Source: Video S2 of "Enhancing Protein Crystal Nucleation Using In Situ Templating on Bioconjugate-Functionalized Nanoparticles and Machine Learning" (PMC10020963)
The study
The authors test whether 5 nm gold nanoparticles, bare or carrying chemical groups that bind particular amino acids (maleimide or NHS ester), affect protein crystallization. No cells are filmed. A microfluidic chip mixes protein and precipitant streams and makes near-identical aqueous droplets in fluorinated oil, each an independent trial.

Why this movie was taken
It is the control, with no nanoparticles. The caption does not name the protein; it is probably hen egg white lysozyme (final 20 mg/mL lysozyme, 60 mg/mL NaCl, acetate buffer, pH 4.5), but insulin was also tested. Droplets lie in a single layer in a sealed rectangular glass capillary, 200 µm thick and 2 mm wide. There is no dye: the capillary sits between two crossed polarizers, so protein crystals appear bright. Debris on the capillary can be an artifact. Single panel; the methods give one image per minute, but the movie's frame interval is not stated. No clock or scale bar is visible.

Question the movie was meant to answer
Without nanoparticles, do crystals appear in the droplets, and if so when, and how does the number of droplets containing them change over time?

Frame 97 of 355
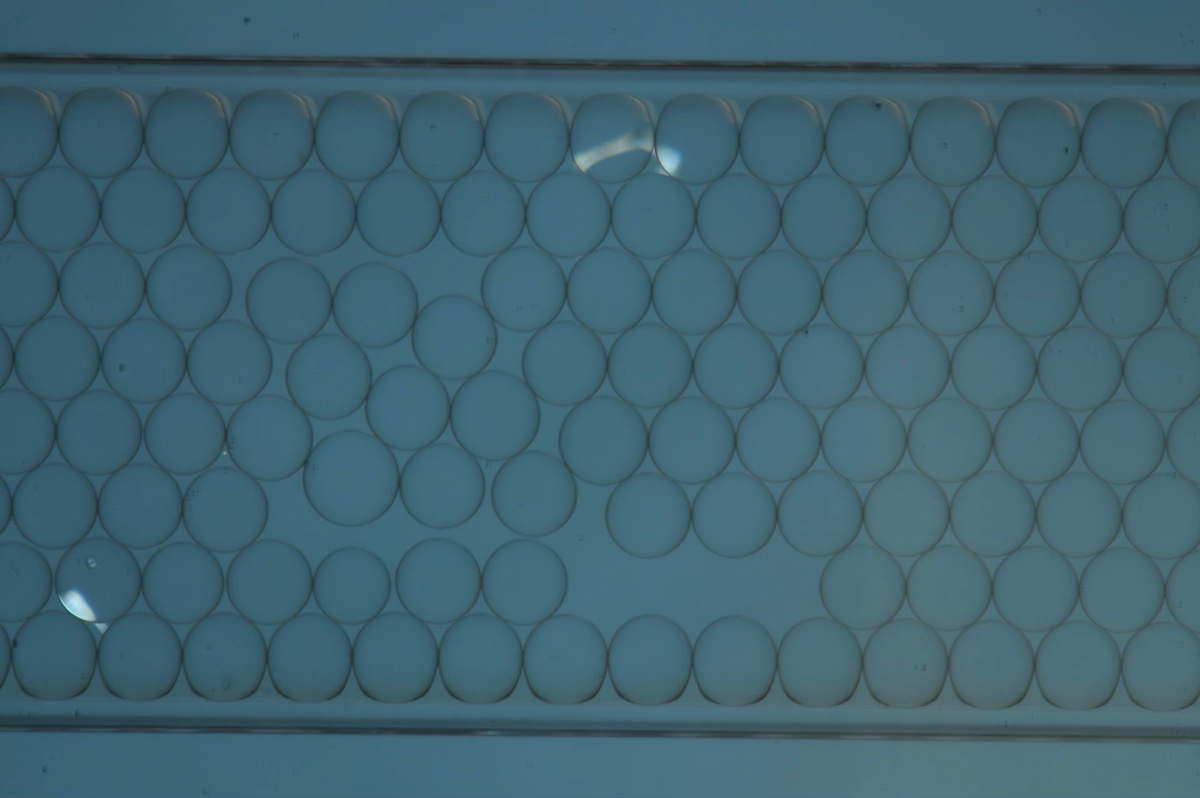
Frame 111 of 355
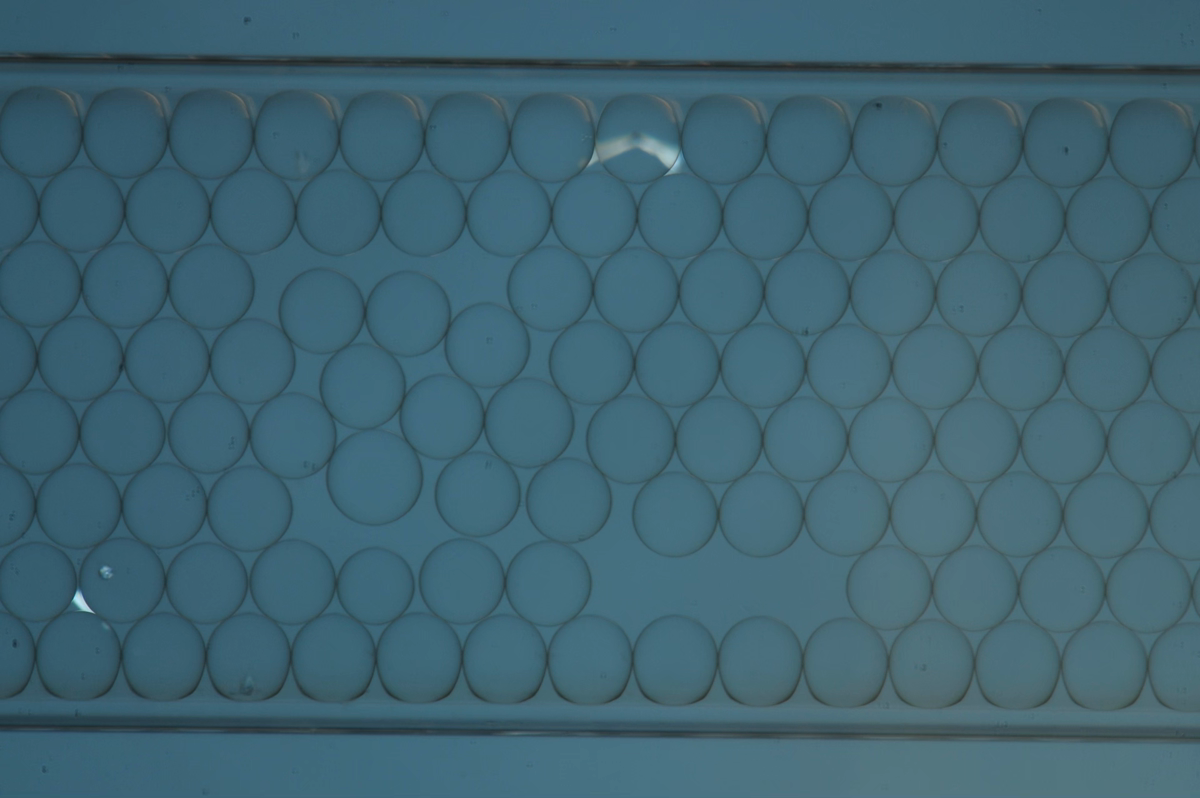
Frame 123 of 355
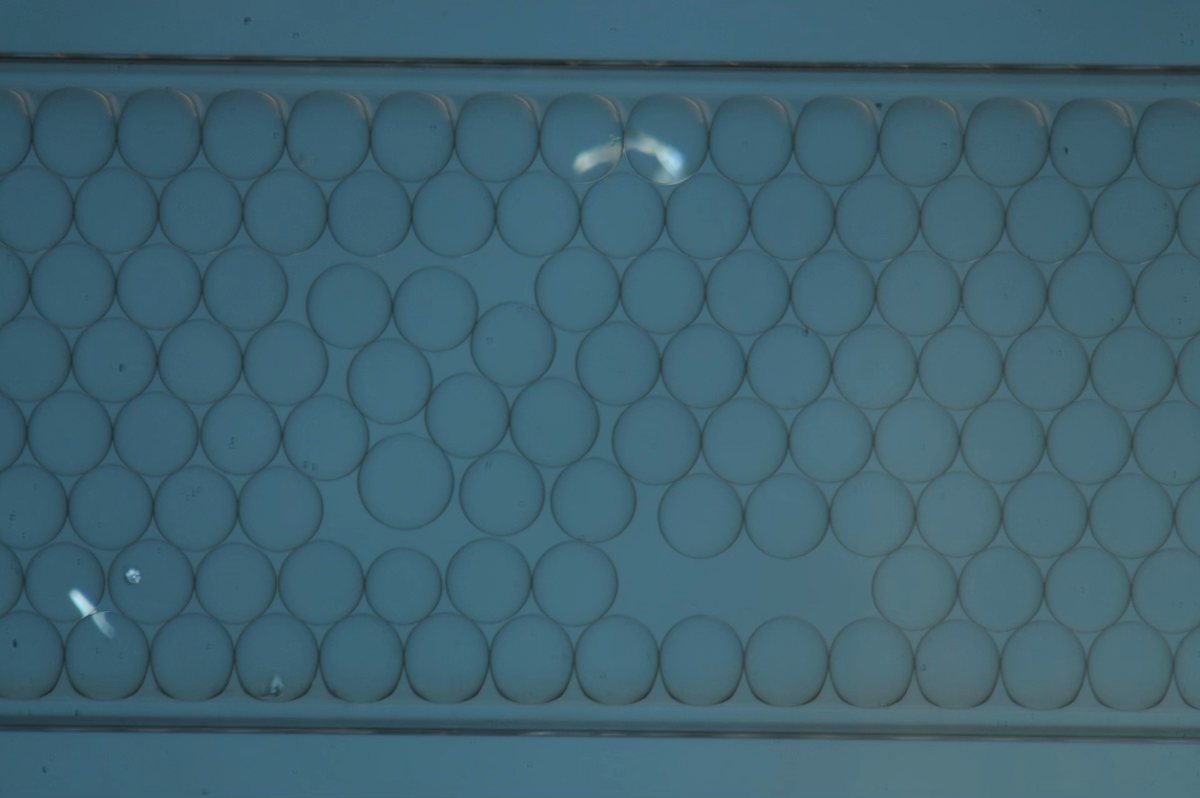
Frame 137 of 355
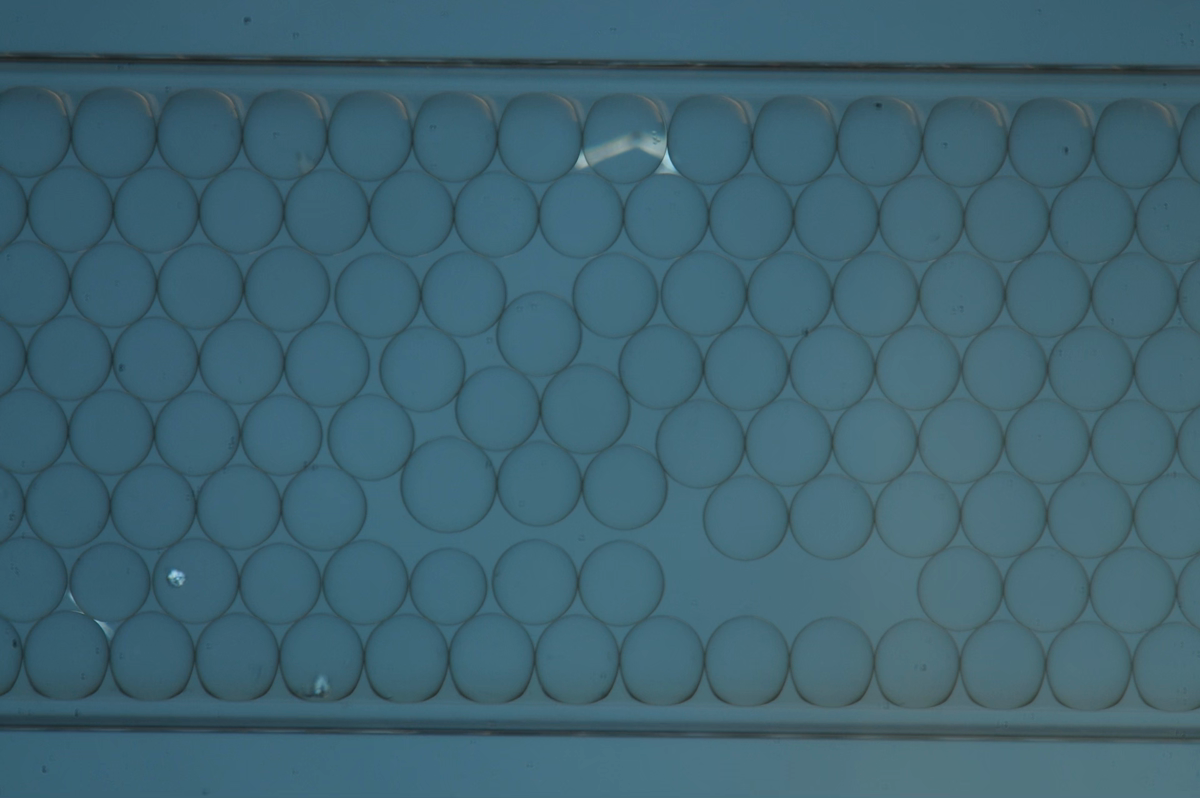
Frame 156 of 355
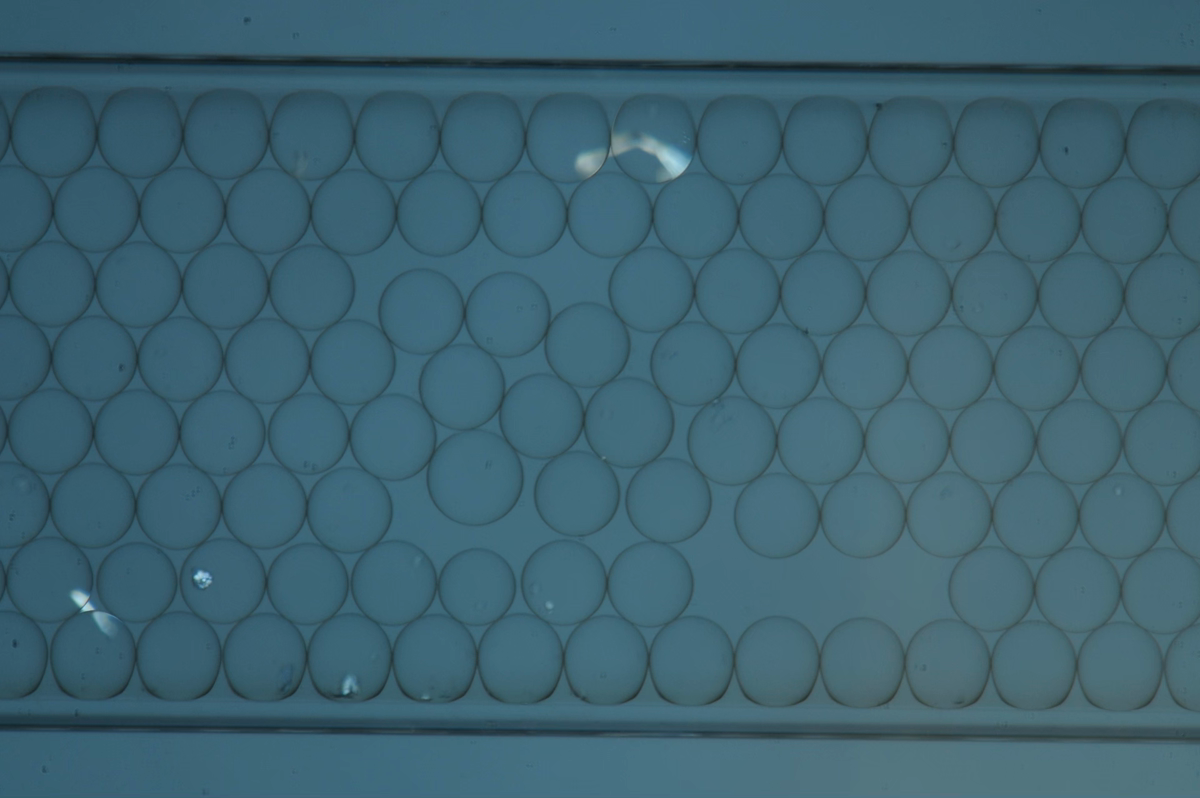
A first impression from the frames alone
The first crystal cluster stops enlarging while mass balance suggests much protein is left, yet no companion appears. Seen: the cluster appears by frame 92, enlarges until about frame 170, then keeps nearly the same width to frame 355. Its droplet gains no clear second body, while most neighbours gain several. Inference: even if it is a solid sphere about 55 µm wide, with typical crystal protein density, a starting 20 mg/mL and a roughly 260 µm droplet, it would hold less than half of the droplet's protein. Lysozyme solubility in about 1 M NaCl at pH 4.5 is far below 20 mg/mL, so simple depletion does not easily explain the stop. Growth poisoning by impurity, lattice strain in an intergrown cluster, or a droplet that started with less protein are alternatives. The lack of a companion fits either a protein-poor droplet or a cluster thicker in depth than it looks.

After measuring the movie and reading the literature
First crystal cluster slows gradually, with a small neighbour
The earliest protein crystal cluster does not stop abruptly and alone: it slows gradually over a time like that of other crystals in the movie, a small second body lies against it, and it may already hold most of the protein able to crystallize, although dissolved protein was never measured.

The proposal was that the first crystal cluster stops enlarging around frame 170 with more than half of its droplet's protein still dissolved, and that no second crystal forms. Dissolved protein and crystal depth, which would settle it, cannot be measured in this movie. What can be checked goes mostly against it.

The cluster slows but does not stop at 170. Followed frame by frame from about frame 88, its bright area rises from 67 px near frame 103 to 252 px near 171, 283 px near 190 and 300 px at the end. It turns around frames 195-205, which lowers apparent area by about 5%. Between 171 and 350 area grows 16-23%. The near-plateau is real later: after frame 240 it gains about 6%.

There is also a second body. A faint outline 25-30 um across, nearly dark between the polarizers, touches the cluster from about frame 198 to the end. It may be a separate crystal or an outgrowth. Having few bodies is not rare either: 24 of 96 droplets show one or none by a rough count.

The mass shortfall depended on the inputs. The reader's numbers give 38%. With the droplet flattened in the 200 um capillary and the measured 58 um width, a solid sphere holds 61% (55-68%) of the protein. The paper's solubility curve (Fig. 2a) reads about 4 mg/mL at this salt, so only about 80% can crystallize. A depth 1.2 times the width would then suffice. This is inference.

The main rise is ordinary. From 10 to 80% of final area the cluster takes 62 frames, and 19 of 64 other cleanly tracked crystals take as long or longer (median 53). Later starters reach 80% later, so slowing follows the crystal's own age more than a common event, though part of that correlation is built in.

Three measurements do not favour this reading. The last approach to 90% is slow, 131 frames against a 90th percentile of 101, partly because of the turn but possibly because growth is impeded. The central mass balance still leaves about a quarter of the crystallizable protein unaccounted for. And the crude volume measure gives impossible values above 100% for some droplets, so this droplet's mid-range rank counts for little.

Depletion in a closed droplet remains the best explanation (about 75%), and is described for emulsion droplets, lysozyme included, in PMC4174877. The source paper scores only whether a droplet holds crystals, so it does not report growth. Nothing here is new beyond one more example; partly impeded growth stays possible for this single cluster.

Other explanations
1. Growth impeded by impurity or lattice strain in this intergrown cluster, about 10%. For: multi-lobed; long tail to 90%; mass balance short. Against: 10-80% time ordinary (19 of 64 as long or longer), slow growth continues.
2. Apparent plateau mostly from rotation, extinction or focus, about 8%. For: the turn at 195-205 cuts area about 5% and brightness about a quarter. Against: near-plateau persists in the stationary stretch.
3. Protein-poor droplet, about 5%. For: few bodies. Against: it started first; visible crystal mid-range, though that measure is weak.
4. Real stop with over half of the protein left, about 2%. Against: checks.

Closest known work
PMC4174877 (opened at keyword passages). Same: protein crystals, lysozyme included, in surfactant-stabilised droplets in fluorinated oil; a growing crystal lowers supersaturation until another nucleation is improbable, and solution ends at the saturation concentration. Differs: conditions aim at one crystal per drop and the growth is simulated; here droplets show a median of 2-3 bodies and growth is measured by area. What is left as new: nothing beyond one more example. PMC12042021 (self-poisoning in diacid crystals, abstract opening only) is the nearest to the impeded-growth rival. Five searches found no paper on lysozyme growth cessation in droplets.

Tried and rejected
- Forward tracking by anchors locked onto fixed debris before frame 122; replaced by backward template tracking.
- The automatic track of this cluster in a check gave a false onset (123); a check's series is used.
- 26 of the 90 tracks in a check were dropped in a check: this cluster, 6 that could not be followed to frame 150, and 19 with jumps or overshoot. The early crystal at (421,683), cited in my earlier draft as a similar curve, is not among the earliest clean tracks and is no longer used.
- The companion score before frame 197 reflects shadows of the cluster and was not used for onset.
- Integrated brightness was rejected as a size measure.
- Residual protein, crystal depth: cannot be tested in this movie.

